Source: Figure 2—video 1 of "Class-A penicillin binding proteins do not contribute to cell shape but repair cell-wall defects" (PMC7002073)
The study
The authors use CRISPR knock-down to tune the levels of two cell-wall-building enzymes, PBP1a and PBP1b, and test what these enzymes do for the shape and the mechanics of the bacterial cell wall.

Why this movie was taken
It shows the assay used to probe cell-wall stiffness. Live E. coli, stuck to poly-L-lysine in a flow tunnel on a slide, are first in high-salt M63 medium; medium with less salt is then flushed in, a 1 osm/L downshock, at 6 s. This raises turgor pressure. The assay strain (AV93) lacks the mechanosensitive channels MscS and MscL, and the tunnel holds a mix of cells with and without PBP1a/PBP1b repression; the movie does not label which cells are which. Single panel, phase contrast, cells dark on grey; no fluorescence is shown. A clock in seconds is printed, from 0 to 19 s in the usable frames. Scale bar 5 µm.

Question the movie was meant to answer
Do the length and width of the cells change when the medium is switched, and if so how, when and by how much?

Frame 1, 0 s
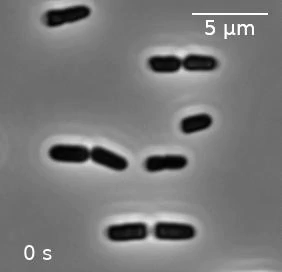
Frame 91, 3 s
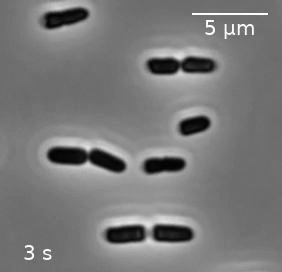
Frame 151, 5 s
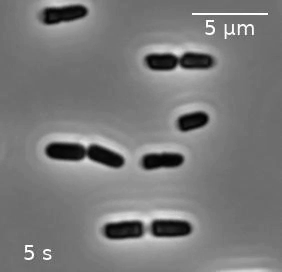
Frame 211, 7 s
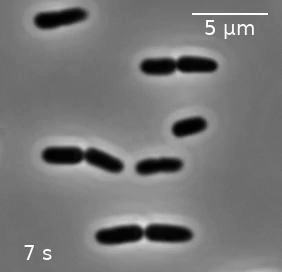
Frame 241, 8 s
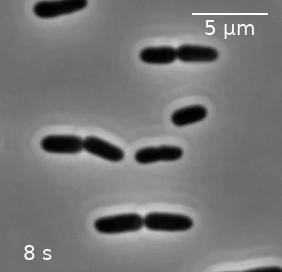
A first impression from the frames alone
Apparent stretch follows starting water loss, which could mimic a softer wall. Seen: the cells with pale cores, square faces or a polar cap at baseline lengthen most by their dark bodies (about 16–25%), while the evenly dark bent pair gains only about 4%. Measured at the outer edge, most of the spread shrinks to about 10–12%. Inference: dark-body length mixes cytoplasm refilling the wall with stretching of the wall itself. If PBP1a/PBP1b repression changed how far a cell plasmolyses in high salt, it could look like a stiffness change. The bent pair still falls below the rest at the outer edge, so it may truly have a stiffer wall or may have started with more turgor.

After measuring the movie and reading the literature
Some apparent wall stretch is contents refilling
In this wall-stiffness test, three of six bacteria or bacterial pairs start with their contents visibly pulled away from an end of the cell, so part of their lengthening when low-salt medium arrives is contents refilling the shell; the movie cannot tell whether this affects the published comparison.

Two tests decide this idea and neither can be run here: the wall is unlabelled, and the movie does not say which cells are repressed. A third, the regression the first reader proposed, was run and does not hold firmly.

What is seen is narrower but clear. In 3 of 6 objects the contents stand back from an end of the cell in high salt: the lower sisters have a gap between them as bright as background, the upper-right cell a long grey pole, the upper-left cell a grey cap. A paler core than rim is present in 4 of 6. After the shift the gap closes to a narrow dip and caps and pale cores go. Plasmolysis followed by refilling is the natural reading.

The first reader's numbers hold. The named cells gain 18-27% by dark body, the bent pair 4-8% per cell. By outer edge 5 of 6 objects lie at 10-12% and the bent pair at 4.6%, although a steepest-gradient edge spreads them again. Dark-body gain exceeds outer-edge gain by 6-16 points in the three withdrawn objects and 1-2 in the others.

The general rule is weak. Paleness tracks summed dark-body gain (rho 0.89, n=6), but no longer significantly with any object left out, and not at all pole to pole (rho 0.26). The evenly dark middle cell stretches 10-15% by every edge, against the idea that well-filled cells stretch little. Centre spacing in the lower pair rises only 3%, hinting at small wall strain, but the upper pair's rises 10%.

The link to PBP1a/PBP1b is untested. Published length gains reach about 11.5%, below most dark-body values here, and diameter differs too; width gain here ignores paleness. Culture data after shock and later sacculus stiffness measurements support mechanical weakness by other routes.

The passages read in the paper do not discuss starting water loss. Cells were grown in this salt, so the withdrawal is unexpected and its cause unknown. Only one uncut control pair in another movie lacks a pale core; a second movie is clipped and cannot serve. Separating cytoplasm from envelope is established. What remains is a known measurement hazard visible in this assay, worth a reanalysis but not evidence against the conclusion.

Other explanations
1. Stiffness (or cell-to-cell wall) differences alone. For: bent pair low by every edge (4-5%); evenly dark middle cell gains as much as pale cells; no paleness relation pole to pole. Against: does not itself close the sister gap or remove caps. Sole cause of the spread in all objects about 0.1; acting alongside refilling about 0.5.

2. Bent pair began with more turgor on a stiffening wall. For: evenly dark, rounded ends. Against: middle cell is darker yet gains 10-15%. About 0.2; not separable from stiffness here.

3. Optical artefact (medium index, halo, focus). For: the 6-s image is blurred; upper-left gain ranges 12-23% with edge definition. Against: persists in sharp frames to 19 s; same medium for all cells; bent pair hardly changes. About 0.05 as sole cause; a several-percent error on edge values is likely.

4. Adhesion: sisters truly apart, then pushed together, or re-tilting. For: bend angle changes 3-4 degrees, poles tilt. Against: outer poles move outward as the gap closes. About 0.05.

5. Baseline water loss from tunnel handling rather than salt growth: cells were grown in the same high-salt medium, so should be adapted. Compatible with the main explanation; untested.

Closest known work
Nearest opened: PMC3325977: cytoplasmic protein and outer-membrane dye in E. coli under sucrose upshock; cytoplasm shortens while total length hardly changes, with withdrawal mostly at the poles. Same separation of cytoplasm and envelope, in the opposite direction; no downshock, no PBP.

PMC8418109 (opened): plasmolysed E. coli in phase contrast beside a WGA wall label, strain taken from wall length. Same remedy, different question.

PMC11005333 (opened by keyword): PBP1B matters for fitness at high salt; no plasmolysis passage returned.

PMC13423804 (opened by keyword): without PBP1b the division site is softer by AFM and prone to osmotic lysis; cites the source paper; no plasmolysis passage returned.

PMC3869158 (search abstract only): channel-less cells under bursting stress.

Buda 2016 PMC5056102, Rojas 2018 PMC6089221, Rojas 2014 PMC4040581: not in the open collection, unread; they may already treat refilling.

Left as new: only that this paper's own stiffness-assay movie shows starting withdrawal in 3 of 6 objects, not discussed in the passages read.

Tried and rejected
Paleness as a general predictor of dark-body gain: rejected as a firm result. It depends on counting the sister gap in each cell's length (rho 0.89 summed, 0.26 pole to pole) and loses significance when any one object is left out. Nine cells as independent units (outer-edge rho 0.75): sisters are not independent and the gap enters their length. Fig. 3 video 1 as pale-core control: rejected for clipping. Threshold 40: unstable in pale cells. Halo peak as wall marker: scatter up to 2.8 px and neighbour interference (middle cell -2%). Centre spacing as wall marker: needs symmetric withdrawal, kept as inference only; upper pair (10%) does not show the small value. Bent-pair left/right split depends on septum detection; pair total used. Literature searches for this confound with class-A PBPs found none, with key papers unreadable.

